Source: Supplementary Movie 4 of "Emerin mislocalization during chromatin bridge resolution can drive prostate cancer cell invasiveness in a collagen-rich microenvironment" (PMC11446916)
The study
The authors examine emerin, a protein of the nuclear envelope and endoplasmic reticulum, in prostate cancer cell lines and patient tumours. Some cells carry micronuclei (small chromatin-containing bodies separate from the main nucleus) that stain very brightly for emerin.

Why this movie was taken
It is an inverse FRAP (iFRAP) experiment on a living PC-3 human prostate cancer cell stably expressing EGFP-emerin, grown on collagen-coated glass. The nuclear envelope is the region bleached, using a 405 nm laser at maximum power; signal outside the bleached region is then followed. Spinning-disk confocal, 60x oil objective, 37 °C. There is a single panel with one channel. The signal is shown in false colour; no colour key is given, but the scale appears to run from blue (low) to red (high). The printed clock runs from 0 to 600 s over 121 frames, about 5 s apart. The frame at which bleaching occurs is not stated. Scale bar 10 µm.

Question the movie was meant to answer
After EGFP-emerin at the nuclear envelope is bleached, what happens, if anything, to the emerin signal in the micronucleus?

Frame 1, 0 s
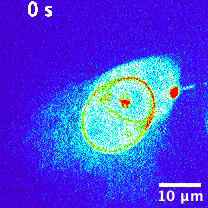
Emerin is a tail-anchored membrane protein that, from other work, is inserted into the ER, diffuses through the continuous ER and outer nuclear membrane, and is retained at the inner nuclear membrane by binding lamins and BAF. Here EGFP-emerin outlines the main nucleus, about 19 by 15 µm, and spreads more weakly through the surrounding cytoplasm, as expected for an ER pool. A sharp curved line and a compact intense focus within the nuclear outline are probably an infolding of the envelope and emerin-rich membrane, though one optical section cannot prove this.

The 2-3 µm body at the cell edge, several micrometres from the nucleus, is presumably the micronucleus; its chromatin is not labelled. It carries far more emerin signal than most of the nuclear rim and sits at the top of the display scale, so modest losses could be hidden.

The experiment asks whether these two pools exchange. If micronuclear emerin is mobile and connected through the ER, bleaching the nuclear envelope should let fluorescent molecules leave the micronucleus and be replaced by dark ones; if it is tightly bound or cut off, its signal should persist.

The rim is still distinct, and strongest on the side nearer the micronucleus, so this looks like the state before bleaching, though uneven partial bleaching cannot be excluded.

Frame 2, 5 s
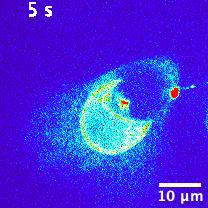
The laser has now bleached EGFP-emerin across about 11 µm, taking in the micronucleus-facing part of the nuclear envelope and neighbouring ER, which confirms that 0 s was before bleaching. The emerin is still there but dark, so the missing rim does not mean the envelope ruptured.

The ER between this zone and the cell edge has also dimmed, although its signal is not abolished. Mobile ER emerin probably swapped with bleached molecules during the pulse, though stray laser light could contribute. In contrast, the far rim keeps most of its signal and ends abruptly at the bleach, as expected if lamina-bound emerin spreads slowly. The remaining bright nuclear area partly ends along the curved line, so a fold may slow exchange there, or the bleach edge may simply coincide with it. The intranuclear focus lies on the bleach border and has lost roughly two-thirds of its saturated area, but it persists.

The micronucleus stays at the display limit with a saturated area about a tenth smaller than before the pulse. Loss of overlapping ER signal, a little stray bleaching or very early emerin loss could each explain this. The unbleached nuclear half and the edge of a neighbouring cell also dim slightly in this frame, so the small drop does not yet show emerin leaving.

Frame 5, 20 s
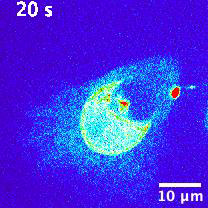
Emerin in the ER is already mixing again, while emerin on the bleached nuclear envelope is not. Over these 15 s fluorescent EGFP-emerin spreads back into the dark cytoplasm between nucleus and cell edge, progressively shrinking the bleached area. The brighter ER patch near the micronucleus evens out at the same time, so peripheral ER is probably one source. Spread over a few micrometres in this time fits lateral diffusion of unbound emerin measured in ER elsewhere, and means the ER here remains continuous.

No bright rim re-forms on the bleached side, and the surviving rim still ends abruptly, as expected if inner-membrane emerin is held by lamins and BAF. The curved line softens and the unbleached nuclear area looks more uniform; local redistribution or a small focus shift could explain both.

The micronucleus stays saturated despite neighbouring ER that exchanges freely. That makes strong retention more likely, but a loss hidden above the display limit, or slow release into the ER, remains possible.

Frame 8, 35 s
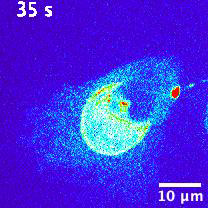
Emerin in the ER keeps mixing while emerin on the bleached nuclear envelope stays dark, so the two pools separate further. Cytoplasm between the nucleus and the micronucleus has filled in a little more, but more slowly than in the first seconds, as expected once local ER gradients flatten. The remaining dark area now roughly matches the missing part of the nuclear outline. Its persistence suggests that most emerin there sits in the inner membrane, where bleached molecules still occupy the binding sites and fluorescent ones arrive slowly.

The surviving rim still ends at the bleach boundary, and the curved line persists, which fits a stable envelope fold. Modest changes in rim sharpness and in the intranuclear focus could reflect focus drift, so they are weak evidence of exchange.

The micronucleus remains at the display limit. Its saturated area is nearly steady after the small drop at the pulse, so there is no clear progressive loss about 30 s after bleaching. This favours emerin that is retained or only slowly released, without showing whether its membrane connects to the ER.

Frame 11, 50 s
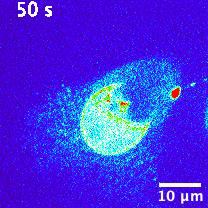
Emerin exchange has entered a slow phase: the ER pool is nearly evened out, while the nuclear-envelope pool stays split into fluorescent and bleached parts. The bleached area is perhaps slightly less dark than at 35 s. If that is real, the likeliest source is mobile emerin re-entering the outer nuclear membrane and the ER above and below the nucleus, since no bright rim returns.

The sharp bleach border is now more informative. Emerin diffusing at about 0.1 µm²/s, a value reported for nuclear envelopes in other cells, should blur it over several micrometres in 45 s, yet the surviving rim and nuclear area still end abruptly. Lamina binding probably slows emerin here, although an envelope fold along the curved border could also hinder its spread.

The micronucleus keeps a saturated area of about the same size. Substantial emerin loss should shrink that area from its edges, so this modestly strengthens the case for retention, but a loss within the saturated centre remains possible.

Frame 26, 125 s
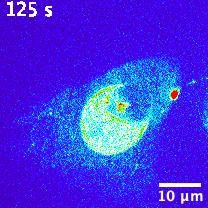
Emerin in the ER has now nearly refilled the cytoplasm around the bleached nuclear half, so the dark area is reduced to roughly the nucleus itself. Bright rim still does not re-form there two minutes after bleaching, which strengthens the view that inner-membrane emerin exchanges slowly. The bleach border has softened slightly where the curved line meets the surviving rim, possibly slow lateral spread, though a small focus shift would look similar.

On the side away from the micronucleus, emerin-containing ER gradually appears about 2 µm farther out than at 50 s and tapers to a point. This only brings it back to its reach before bleaching, so ER moving within an existing thin process, or thin cytoplasm returning to the focal plane, fits better than new cell extension.

The micronucleus remains at the display limit, but its saturated area shrinks gradually to about three-quarters of its size at 50 s and becomes rounder. This is the first hint that it might be losing emerin, yet rotation, shape change or defocus could explain it, since the body was elongated until about 95 s. Most of its emerin seems retained, while loss hidden by saturation remains possible.

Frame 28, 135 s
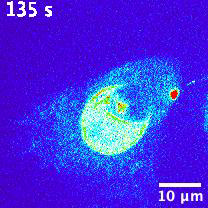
Emerin distribution is essentially unchanged over these 10 s: the ER pool is already well mixed and the nuclear-envelope pool exchanges too slowly to register. The bleached half of the nucleus stays dark with no new rim.

The curved line looks crisper again, and a short second line appears just inside the surviving rim near the intranuclear focus. Diffusion cannot re-sharpen a border, so the softening noted at 125 s was more likely a small change in focus or envelope position than lateral spread of emerin. The additional line is probably part of the same folded membrane coming into the optical section, not newly recruited emerin.

The micronucleus remains at the display limit and keeps the reduced saturated area it had reached by 125 s, with small variations in outline from frame to frame. The earlier decrease was therefore not a passing flicker, but it does not continue here. Slow emerin loss and a stable rotation of the body both fit. The tapered ER tip on the far side has not visibly advanced, so this interval adds no support for process extension.

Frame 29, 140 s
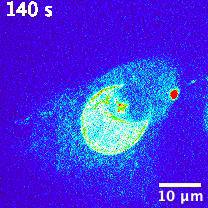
Emerin exchange shows no measurable progress over these 5 s, as expected with the ER pool largely mixed and the nuclear-envelope pool turning over slowly. The bleached half of the nucleus still lacks a bright rim, and the surviving envelope ends at the same places. The curved line and the short line near the intranuclear focus look more broken than at 135 s. A reversal this quick fits small movements of folded membrane through the optical section better than emerin binding or release.

In the tapered process away from the micronucleus, ER emerin forms a slightly clearer strand toward the tip, but the tip has hardly moved. An ER tubule shifting into focus is probably enough to explain this, so it does not show that the process is growing.

The micronucleus keeps its position and a saturated area of about the same size, again consistent with retained emerin but adding little new evidence.

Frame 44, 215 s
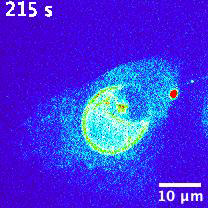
Emerin in the nuclear envelope remains divided into fluorescent and bleached parts, but a faint arc begins to appear on the bleached side. Toward 215 s it is on average slightly brighter than the ER just outside it, while staying far below the surviving rim. Mobile emerin in the outer nuclear membrane is the likeliest contributor, with limited inner-membrane exchange possible.

This arc lies about 1-1.5 µm inside the position of the rim before bleaching, so the dark area is smaller partly because the nuclear section itself is smaller. The surviving rim becomes more continuous and the unbleached nuclear area inside it dims. A focus change or slight tilt of the nucleus could do this; a simple move toward the equator would instead enlarge the section. The stretch of rim beside the micronucleus-facing cut, brightest just after the pulse, no longer stands out. That fits slow lateral exchange, although the fold meeting the rim there has also moved.

The tapered ER strand away from the micronucleus has faded and no longer reaches as far, which fits ER retraction or focus change.

The micronucleus stays saturated at nearly the same size, which favours retained emerin during this interval.

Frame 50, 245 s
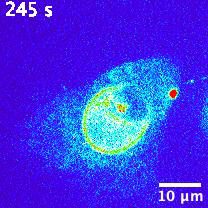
Emerin is reaching the bleached envelope slowly: the ER pool is largely mixed, and four minutes after the pulse the bleached half has a faint border a little brighter than the ER just outside it. The border is far weaker than the surviving rim. Mobile emerin in the outer nuclear membrane could account for it, so binding sites at the inner membrane have probably exchanged little, but some inner-membrane return is possible.

The surviving rim becomes thinner and crisper, with no obvious dimming near its cut ends over these 30 s. The nuclear section remains smaller than before bleaching, so the sharpening need not mean that the section lies nearer the equator; a slight tilt or focus change is enough. The short fold near the intranuclear focus now looks like a patch, probably membrane shifting through that section rather than emerin recruitment.

The micronucleus changes outline only within its usual flicker and remains saturated. Its emerin is still best explained as retained over this interval, though saturation could hide a modest loss.

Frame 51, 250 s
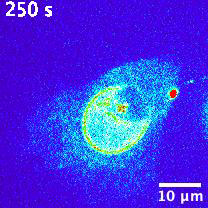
Emerin shows little measurable redistribution over these 5 s, as expected with the ER pool largely mixed and the nuclear-envelope pool turning over slowly. The surviving rim still stops at nearly the same places, and the bleached half of the nucleus has gained no bright rim. The faint border seen there at 245 s persists and stays slightly brighter than the ER just outside it, so it is probably emerin returning to the nuclear surface. Whether it lies in the outer or inner membrane cannot be told.

Part of the curved line near the intranuclear focus is crisper, while the focus itself is slightly weaker. Opposite changes this quick and small fit folded membrane shifting in the optical section, or noise, better than emerin moving between them. The ER on the side away from the micronucleus differs only by flicker.

The micronucleus remains saturated, with a slightly changed outline but a similar area, so its emerin still appears retained; this interval adds little new evidence.

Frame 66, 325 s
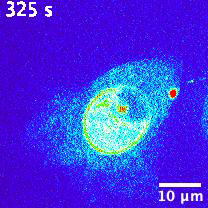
Emerin on the bleached nuclear envelope is recovering slowly, but the two envelope populations remain distinct more than five minutes after the pulse. The faint arc bordering the dark half of the nucleus brightens through this interval and is now consistently brighter than the ER just outside it. Emerin in the outer nuclear membrane, seen edge-on, could give such an arc without much refilling of inner-membrane sites; partial inner-membrane exchange is also possible.

The unbleached nuclear area gradually brightens while its rim becomes no stronger. No obvious fluorescent source could supply such a gain, so a change of focus or a slight tilt that brings more of the upper or lower envelope into the section is likelier. The same movement could explain why the curved fold fragments while the patch near the intranuclear focus becomes more compact.

The micronucleus remains saturated, at most marginally smaller and within its usual flicker. Its emerin still appears largely retained despite exchange in the neighbouring ER, though a loss hidden by saturation remains possible.

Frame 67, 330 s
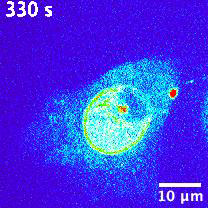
Emerin shows no measurable redistribution over these 5 s, which fits an ER pool that is already mixed and an envelope pool that turns over slowly. The surviving rim still stops at the same places. The faint arc bordering the bleached half of the nucleus is still there, slightly brighter than the adjacent ER and much weaker than the surviving rim, so it still reads as limited return of emerin, probably mostly to the outer membrane.

The compact patch inside the surviving rim now resolves into two short strands, and that rim looks more continuous. Emerin would be unlikely to sort itself into two lines this fast, so these are probably folded envelope membranes shifting slightly through the optical section. The small rearrangement of signal within the intranuclear focus is no larger than its usual flicker.

The micronucleus remains saturated with a similar area, again consistent with retained emerin but adding little new evidence.

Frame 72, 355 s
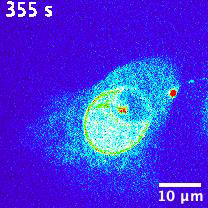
The micronucleus begins to lose detectable emerin: its saturated area falls steadily through these 25 s and is now about a quarter below the level it held from about 150 to 310 s. Slow release into the ER would fit, but the body could also be moving slightly out of the optical section, and saturation still hides how much emerin remains.

Emerin on the envelope remains in its slow-exchange phase. The bleached half of the nucleus keeps its faint bordering arc, and the surviving rim ends where it did, consistent with emerin held at the inner membrane. The two short strands merge back into one band as the curved line fades, again fitting folded envelope moving relative to the section.

On the side away from the micronucleus, a patchy, broad ER sheet gradually becomes more even, and its flank draws in toward a tapered outline. Mobile emerin had already mixed through this network, so this is more likely ER or thin cytoplasm changing shape, or shifting through the optical section, than a new supply of emerin. The tip does not advance, so cell extension is still unsupported.

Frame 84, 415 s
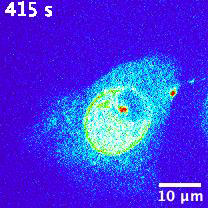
The micronucleus keeps losing detectable emerin: its saturated core shrinks steadily from 355 s, by well over half by 415 s, and its whole footprint contracts so that a less intense border shows around the core. A fall this steady over a minute is not flicker.

General photobleaching is unlikely to explain it alone, because the surviving nuclear rim, the unbleached envelope and the edge of a neighbouring cell do not dim in parallel. Slow release of emerin into the ER, replaced by bleached molecules, would fit. However, the intranuclear focus grows brighter and more compact over the same period, which suggests that the optical section has shifted; the micronucleus could simply have tilted or moved out of focus. The saturated centre still hides how much emerin remains.

Emerin on the bleached envelope keeps a weak arc, slightly brighter than the adjacent ER but with no strong rim, consistent with slow exchange at the inner membrane. The ER opposite the micronucleus becomes patchy again without clear extension, probably through local rearrangement or focus change.

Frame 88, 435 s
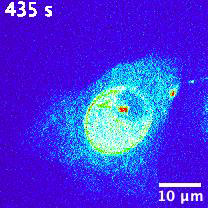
The micronucleus still looks as if it is slowly losing detectable emerin. Its saturated core fluctuates but does not regain its earlier size, and by 435 s it is a narrow sliver inside a less intense border. The main nucleus does not dim generally and the intranuclear focus stays at the display limit, so photobleaching from imaging alone remains an unlikely cause. Gradual exchange with an ER pool now diluted by bleached molecules fits, but a slight tilt or local defocus of such a small body would look similar, and the latest narrowing rests on one frame.

At the surviving rim's cut end on the micronucleus-facing side, the border looks a little less distinct by 435 s, but emerin signal there is not measurably lower than at 415 s. Further lateral exchange with bleached emerin is therefore not shown over these 20 s. The bleached half still lacks a strong rim, so inner-membrane emerin there remains slow to turn over.

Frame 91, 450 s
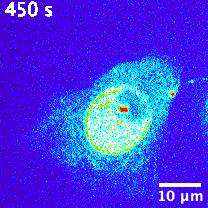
The micronucleus continues to show less emerin than in the first minutes: its saturated core remains small through these 15 s and ends as a compact dot rather than a sliver. The narrowing at 435 s therefore was not a single-frame fluctuation. The main nucleus does not dim alongside it, which still argues against imaging photobleaching alone. Slow release into the ER, with bleached molecules taking its place, fits, but the change of shape also suggests that the micronucleus is turning or shifting in the optical section, so the amount lost is uncertain.

The surviving rim beside the bleached half looks thin and crisp up to its cut end, with emerin signal there unchanged. The bleached half keeps a weak border, as expected if inner-membrane emerin turns over slowly. Outside the cell, a thin beaded strand toward the neighbouring cell looks more continuous, probably a fine process coming into focus. It lines up with a small pointed corner of the cell edge, not with the micronucleus itself.

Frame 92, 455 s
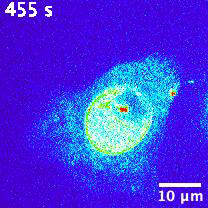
Emerin shows no measurable redistribution over these 5 s, as expected with the ER pool mixed and the envelope pool turning over slowly. The micronucleus keeps only a small saturated core inside its less intense border. The core changes from a compact dot to an irregular speck without regaining its earlier size, so the lower signal persists. Slow exchange with the partly bleached ER pool and a tilt out of the optical section both remain possible.

The bleached half of the nucleus still has only a faint, patchy border, and the surviving rim ends where it did. The curved line reappears across the unbleached nuclear area while the band near the intranuclear focus strengthens slightly, again fitting folded envelope moving through the section better than emerin recruitment.

The strand outside the cell is reduced to an isolated bead, so its greater continuity at 450 s was probably a passing focus change or noise.

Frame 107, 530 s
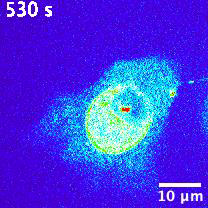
The micronucleus continues to lose detectable emerin, and by 530 s most of its core has fallen below the display limit. Single frames still flare briefly, but the core never regains its size of the first minutes, and the bright area as a whole is smaller. The nuclear rim and unbleached envelope do not dim comparably and the intranuclear focus stays saturated, so imaging photobleaching alone remains unlikely. Gradual release of fluorescent emerin into the ER, with bleached molecules replacing it, fits best; slow movement of this small body out of the section is not excluded. My early reading of retention should now be narrowed to slow exchange over minutes.

The dark part of the bleached nuclear half shrinks slightly and its bordering arc is more continuous, but the arc stays weaker than the surviving rim. Mobile emerin in the outer membrane and overlying ER is probably contributing, with inner-membrane turnover still slow.

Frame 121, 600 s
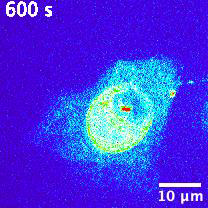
The micronucleus keeps its reduced emerin level over these 70 s, with no clear further loss. A tiny speck at the display limit comes and goes within a small, less intense body, so the decline has either slowed or is lost in the flicker. Its signal stays well below that of the first minutes while the intranuclear focus remains saturated. This still favours slow exchange of micronuclear emerin with an ER pool diluted by bleached molecules, although movement out of the section cannot be excluded.

On the bleached half of the nucleus, a pale arc now closes the outline almost continuously and the dark area is slightly smaller. Emerin is probably returning gradually from the ER and outer membrane, perhaps with limited inner-membrane exchange. Even so, the arc remains weaker than the surviving rim after ten minutes, so most lamina-associated emerin there probably turns over slowly. The curved line breaks up at the end, within the fluctuations seen before.

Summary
Emerin moves through the continuous ER and outer nuclear membrane, and other work shows that lamins and BAF retain it at the inner membrane. At 0 s EGFP-emerin marks the envelope and ER and is extremely concentrated in the presumed micronucleus. By 5 s the laser has bleached the micronucleus-facing part of the envelope and dimmed the nearby ER. ER emerin mixes again within about 20-50 s, and the micronucleus-facing ER keeps brightening gradually up to 600 s. The envelope pool exchanges far more slowly: its cut ends remain visible for minutes. A weak arc becomes brighter than the adjacent ER from about 200 s and nearly closes the bleached half by 600 s, still well below the surviving rim. The nuclear section shrinks from about 19 by 15 µm to 16 by 14 µm, so the nucleus changes shape, tilts or shifts in focus meanwhile. Micronuclear emerin falls in steps: its saturated area drops slightly at the pulse, declines further by about 125 s, holds from about 150 to 310 s, then falls steadily to half that level by 375 s and is almost gone by 500-600 s. Slow release of fluorescent emerin into the ER, with bleached molecules replacing it, fits best. Movement of the micronucleus out of the section could contribute.

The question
Micronuclear emerin signal falls after the envelope is bleached, mostly slowly rather than at once. The drop at 5 s is only about a tenth of the saturated area and may reflect lost ER haze or stray bleaching. The area is about a third smaller by 125-250 s, over four-fifths smaller by 415 s and only a speck at 600 s. The main nucleus and a sliver of a neighbouring cell do not dim in parallel, which argues against imaging bleaching alone. The micronucleus-facing ER brightens, which is compatible with exchange, but that cell edge also bulges outward late and may be thicker. In the study's companion movie, where the micronucleus is itself bleached, it regains more than half of its saturated area within nine minutes. That supports exchange with unbleached emerin, though in another cell. The movie answers the question partly: the decline is clear, but its cause is not. Saturation hides the early kinetics, the main fall coincides with signs of a focus or tilt change in the nucleus, and only the edge of one unbleached cell serves as control. Transfer to the envelope itself is not traced.

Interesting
First, the intranuclear focus, on the bleach border, loses most of its saturated area at the pulse and nearly all by 90-260 s, but is saturated again from about 325 s onward, while the bleached rim stays weak. It may be an envelope invagination that accepts emerin faster than the rim; focus drift is a strong alternative. Confidence is low to moderate. Z-stack FRAP with lamin and ER-lumen markers would test it.

Second, the bleach border partly follows a curved line already present at 0 s and stays abrupt for minutes. A fold might separate envelope domains and hinder emerin diffusion, or the overlap may be coincidental. In contrast, the bright stretch of rim at the micronucleus-facing cut loses its excess signal over the first minutes, which may be lateral exchange or the fold moving away. Confidence is low. Bleaching spots on either side of the line, and bleaching nuclei without folds, would test it.

Third, a thin emerin-positive strand runs outward from the cell edge. In the first seconds its base almost touches the micronucleus; later it is beaded and lines up with a pointed corner of the cell edge about 3 µm from the micronucleus. It could be an ER-containing process or retraction fibre anchored at the cell edge; a membrane link to the micronucleus is not resolved. I am confident that it exists, but not of its identity. Membrane, ER and DNA labels with super-resolution or electron microscopy would identify it.

